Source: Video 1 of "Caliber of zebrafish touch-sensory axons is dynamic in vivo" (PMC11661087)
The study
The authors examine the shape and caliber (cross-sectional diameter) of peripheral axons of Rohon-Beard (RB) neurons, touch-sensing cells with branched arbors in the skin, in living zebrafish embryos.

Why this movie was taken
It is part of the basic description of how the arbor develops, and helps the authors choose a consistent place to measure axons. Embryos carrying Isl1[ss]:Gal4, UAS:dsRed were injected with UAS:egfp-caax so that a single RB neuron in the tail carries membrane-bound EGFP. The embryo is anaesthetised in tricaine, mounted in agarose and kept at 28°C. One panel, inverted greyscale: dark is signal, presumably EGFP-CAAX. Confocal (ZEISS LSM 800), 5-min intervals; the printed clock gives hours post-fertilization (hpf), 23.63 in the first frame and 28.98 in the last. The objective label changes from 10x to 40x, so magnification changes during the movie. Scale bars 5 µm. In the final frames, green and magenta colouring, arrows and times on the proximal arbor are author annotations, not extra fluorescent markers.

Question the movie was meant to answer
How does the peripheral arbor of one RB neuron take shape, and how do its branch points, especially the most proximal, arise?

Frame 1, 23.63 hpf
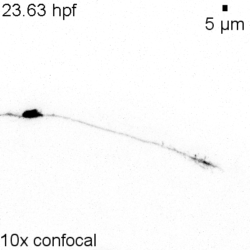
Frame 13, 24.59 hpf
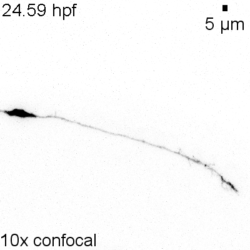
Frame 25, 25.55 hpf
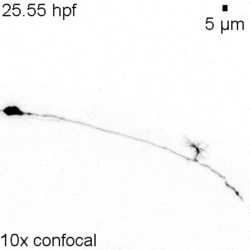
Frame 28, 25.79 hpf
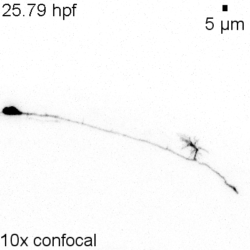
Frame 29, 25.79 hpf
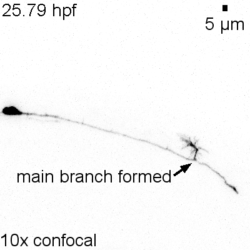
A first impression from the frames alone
The side branch arises about where the splayed growth cone sat an hour earlier. Seen: at 23.63 hpf the densest filopodial splay of the growth cone sits almost exactly where the side branch erupts at 24.75–24.83 hpf and where the 'main branch' junction is marked at 25.79 hpf. Meanwhile the tip had moved on. A hooked protrusion that persisted nearer the soma (24.19–24.43 hpf) did not become the branch. Established knowledge: in cultured cortical neurons, interstitial branches form where a growth cone paused earlier. Inference: the rear of the growth cone may leave a primed patch on the shaft, so this 'interstitial' branch could be a delayed growth-cone split. The positions are in image coordinates, and the soma shifts during this interval, so the match is approximate.

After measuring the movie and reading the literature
Skin branch sprouts where growth cone once passed
In one touch neuron, the branch that enters the skin sprouts at the rear edge of where the advancing axon tip was an hour earlier, but the tip lingered longer at another spot that made no branch, so one match cannot show that the tip marks branch sites.

Is the side branch of this Rohon-Beard neuron born where the growth cone sat an hour before, as if that stretch had been primed? The tests that would settle it (many neurons, earlier filming, tissue landmarks) cannot be run: there is one neuron and one main branch, and none of three other movies shows such an event.

The position match is partly real. In frame 1 the growth cone spans x 193-210 px at half-maximum, peaking at 205. The branch base appears at x~193-195 in frames 14-15 and stays there: within the footprint, but at its rear edge. Drift is not the cause, since nearby shaft protrusions hold within ~3 px although the soma slides ~12 px.

Priming is not supported. Filopodia at the site fall from 1668 in frame 1 to 10-58 in frames 7-10 before rising again. The growth cone lingers longest at ~216-222 px, and its splay at ~225 px in frame 11 exceeds that of frame 1 (4744 against 3279). No branch appears there by 26.40 hpf. Two results lean the other way: frame 1 is a genuinely large splay, and on-axis signal at the site reaches the 80th-82nd percentile in three frames. A pause before filming cannot be excluded.

The identity of the shaft matters more. The authors label the sprout 'main branch formed', and caption the main peripheral branch as growing out of the spinal cord into the skin. One arbor branch lies across the parent shaft in 12 of 12 sampled frames over 1.3 h without retracting, as if shaft and arbor lay at different depths. I infer, at ~80%, that the shaft is the descending central axon and the branch is the peripheral axon itself. No depth or cord marker shows this directly. 

That mode of birth is known: PMC3121664 found that 60% of 47 peripheral axons arise from central axons after local protrusions and F-actin accumulation. The site there is mostly near the soma, 10.7 µm on average. Here it is ~180-190 px away, probably over 100 µm, though scale bars disagree. That distance is unusual, and counts somewhat against my reading, but the study allows a distant minority.

Source Figures 1, 2, 3 and 6 show the branch or later arbors, with no dwell analysis. I rate this a probable instance of a known event with an untested, probably coincidental overlap.

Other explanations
1. Growth-cone pause primes the shaft (delayed split). For: site inside the frame-1 footprint; frame-1 splay is large (3279); on-axis signal at the 80th-82nd percentile in frames 6, 7, 11. Against: filopodia nearly vanish in frames 7-10, and the stronger site stays unbranched. ~10%; actin or microtubule memory is invisible here.
2. Shared external cue (e.g. a somite-boundary exit) that makes the growth cone splay and later favours sprouting. For: 67% of 36 peripheral axons exit at somite boundaries in PMC3121664. Against: no landmark visible, and larger splay elsewhere. ~15%; untested, and compatible with the best explanation.
3. Sprouting a set distance behind the tip. For: begins ~40 px behind it, after filopodia over ~190-215 px. ~15%; one event, untested.
4. Drift artefact. Against: local landmarks stable within ~3 px although the soma moves ~12 px. <5%.
5. The shaft is after all a peripheral axon already in skin. For: unusually distant branch site; no cord marker. Against: crossing in 12 of 12 frames, authors' label and caption. ~20%.
Rivals overlap, so the figures are not meant to sum to 100%.

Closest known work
PMC3121664 (opened), nearest: 60% of zebrafish RB peripheral axons (n = 47) arise as branches of central axons; protrusions and F-actin precede initiation; mean 10.7 µm from the soma centre, 83% near it. Same: collateral birth after local filopodia. Left as new: only one apparent distant site, ~180-190 px away (roughly 135-235 µm by the movie's bars), within a minority that study allows; it has no growth-cone dwell test in what I read.
PMC9596160 (opened): peripheral axon most often a branch of the central axon near the soma; arbor branches by bifurcation and interstitial branching; contacting arbor axons normally repel.
PMC3549987 (opened): zebrafish motor axons bifurcate, then form distal collaterals; different neuron.
PMC12114523 (opened): published version of the source.
Branching at former growth-cone pause sites in cultured cortical neurons (Szebenyi/Kalil, 1998): recalled only; not found in three searches, so a lead, not a test.

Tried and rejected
First ridge trace was captured by the printed label and, late on, by the side branch; only x>145 was used and the trace redone. Registration to the soma rejected, as it moves independently of nearby shaft landmarks. Primed-patch search: no filopodial residue and no clear on-axis one (80th-82nd percentile in 3 frames), while the same filopodial measure detects the hook and branch onset. Median 40x intensity does not separate shaft from arbor. Automatic crossing count: 1 in frame 59, 0 in frames 62-67, then one consistent crossing in 12 of 12 frames; other hits near the junction are inconsistent and not counted. Other movies could not test the claim.

